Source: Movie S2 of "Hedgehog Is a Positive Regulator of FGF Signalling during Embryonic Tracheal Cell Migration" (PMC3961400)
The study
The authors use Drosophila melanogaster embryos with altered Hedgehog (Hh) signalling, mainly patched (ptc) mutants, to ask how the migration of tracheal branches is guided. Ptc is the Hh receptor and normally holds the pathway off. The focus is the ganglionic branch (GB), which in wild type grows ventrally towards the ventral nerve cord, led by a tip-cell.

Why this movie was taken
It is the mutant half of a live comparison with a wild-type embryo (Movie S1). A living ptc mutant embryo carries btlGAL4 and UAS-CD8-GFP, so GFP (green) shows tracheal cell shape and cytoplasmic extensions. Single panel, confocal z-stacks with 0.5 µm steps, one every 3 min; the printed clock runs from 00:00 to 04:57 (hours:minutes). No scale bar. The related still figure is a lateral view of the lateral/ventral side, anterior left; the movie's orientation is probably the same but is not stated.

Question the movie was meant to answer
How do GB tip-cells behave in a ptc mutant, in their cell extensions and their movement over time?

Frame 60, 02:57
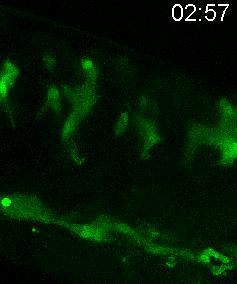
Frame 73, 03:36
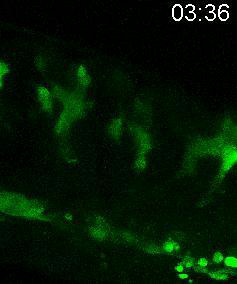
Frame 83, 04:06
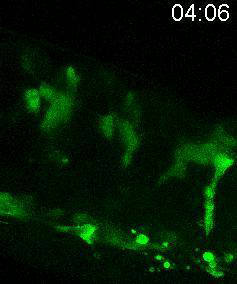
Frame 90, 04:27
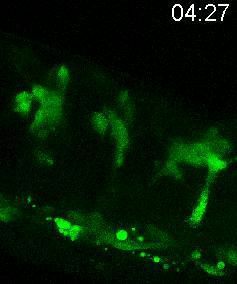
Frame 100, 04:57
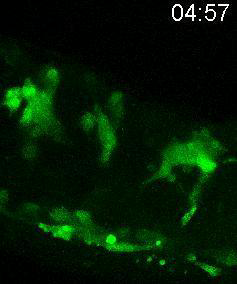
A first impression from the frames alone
One late branch crosses most of the gap, loads its distal part, then stops and bends anteriorly. Seen: a faint thread at 03:36 lengthens steadily and becomes, by 04:06-04:12, a process whose segmented distal part is brighter than its neck. After about 04:18 the front bends anteriorly, frays and pulls back, and the bright part later slims. Inference: this mutant can still support directed outgrowth. The defect may therefore be local, delayed or stochastic in each branch, or may lie in a late step such as holding the distal cell body in place. The bright distal segment could be a tip-cell soma, piled-up membrane, or two cells joined by a thin neck.

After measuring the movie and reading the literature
One mutant airway branch nearly arrives, then recedes
In one fly embryo lacking Patched, one of three airway clusters still in view sent a late branch about four fifths of the way to the visible ventral midline cells, then tilted forwards and shortened a little; the paper marks the start of this growth but does not describe how it ended.

What cannot be tested comes first: there is no nuclear marker, no labelled nerve-cord edge, no z-stack and no second mutant movie, so cell identity, entry, true three-dimensional shortening and frequency stay open.

Patched-deficient embryos end with no ganglionic branches in the nerve cord, and the movie's legend says the tip-cell cannot advance towards it. One branch, of three clusters in view late in this one embryo, does advance. A thread leaves the posterior prong of the right-hand cluster near 03:33, and its tip reaches y 239 by 04:09, at 3-4 px per frame with some unevenness. That is about four fifths of the distance to the visible ventral GFP cells. The middle branch does not follow: it makes one brief filament, present at full length in a single frame, and returns to its starting length.

Between 03:54 and 04:03 the process gains more than threefold in signal while neighbouring tissue stays level, so the change is local. Both halves brighten together; the distal bias appears as the neck dims. A cell body moving down would do this, but so would a local shift into the imaged stack.

From about 04:18 the tip withdraws 12-15 px over some 15 minutes, then holds with a slight regain. The node hardly moves vertically, so the shortening is real in projection. The anterior bend is mostly field drift of about 20 px, leaving a tilt of about 9 degrees and a short kink.

Wild type weakens a mutant-specific reading. Normal branches also carry beads and thin necks, and late on their bright segments turn anteriorly. I found no net retreat there, but I tracked one branch with 10 px of scatter, nearly the size of the mutant effect. The control is suggestive only.

The paper already holds half of this. Fig 3F'' sets its asterisk on this process at 03:51 and the text calls it cytoplasmic elongation; Fig 3B shows a fixed mutant branch with a nucleus far ventrally. What remains new is the course after 03:51: peak, stall and partial shortening. It sits awkwardly with 'not able to advance'. My searches found no described case, but they match titles and abstracts only.

Verdict: a real event in one branch of one embryo, best read as a late, stalled outgrowth in a mutant known for stalled branches. Whether the defect lies in late entry or holding cannot be decided here. Several embryos with a nuclear marker, a marked cord edge and full stacks would settle it.

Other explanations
1) Ordinary GB shape change plus projection (about 30%). Wild-type GBs show bright beads, thin necks and, from about frame 84, bright segments that turn anteriorly with a dim part continuing ventrally. The control for retreat is weak: the one tracked wild-type distal segment keeps 76-86 px from midline cells over frames 70-100, but that 10 px scatter is almost as large as the 12-15 px mutant retreat, and the tracker sits on the segment rather than its end. Against: the mutant shortening is directional, over about five frames, and then holds.
2) Tilt or z-shift of the embryo (about 12%). For: field drift starts near frame 80 and the arch brightens 67 to 141 over frames 70-100. Against: no shared intensity jump at frames 79-82, and the advance begins before the drift.
3) Another branch type or a tether (about 8%). LTp and GB cannot be told apart in ptc. A thick branch also turns anteriorly at the posterior edge in wild type. A thin filament from the anterior prong reaches towards the process from about frame 91, after retreat has begun.

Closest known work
Nearest, opened: PMC3961400 (source). Same embryo and same process at 03:51, called cytoplasmic elongation, plus a fixed mutant GB with an advanced nucleus. What is left as new: the course after 03:51 (peak, stall, 12-15 px shortening) in one branch. PMC5117212 (opened by keyword): tracheal tip-cell fate and FGF; the keywords gave no passage on GB retreat. PMC3131284 (opened by keyword): no match for ganglionic, stall or misrout. PMC2994725 and PMC6795481: search openings only, not opened; terminal-cell fate in hairy mutants, and tracheal sprouts invading flight muscle.

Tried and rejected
Global refocus or gain change: rejected by flat references at frames 79-82; a local z-shift is not excluded. Drift as the cause of shortening: rejected, node y is stable; drift does explain most leftward motion. Path tracer: false short length at frame 94; unreliable before frame 77 with the root at the image edge. Automatic ventral landmark: contaminated by the process, not used. Automatic wild-type tips: jump between structures, not used; the a check tracker is better, with 10 px scatter. 'Monotonic' advance, claimed in my first version, is withdrawn: the trace steps back at frame 74. Repeat in the middle mutant branch: tip 174 at frame 76, 183 at 77, 205 at 78 and 174 at 79, a brief filament, not the same event; it counts against a general late advance.

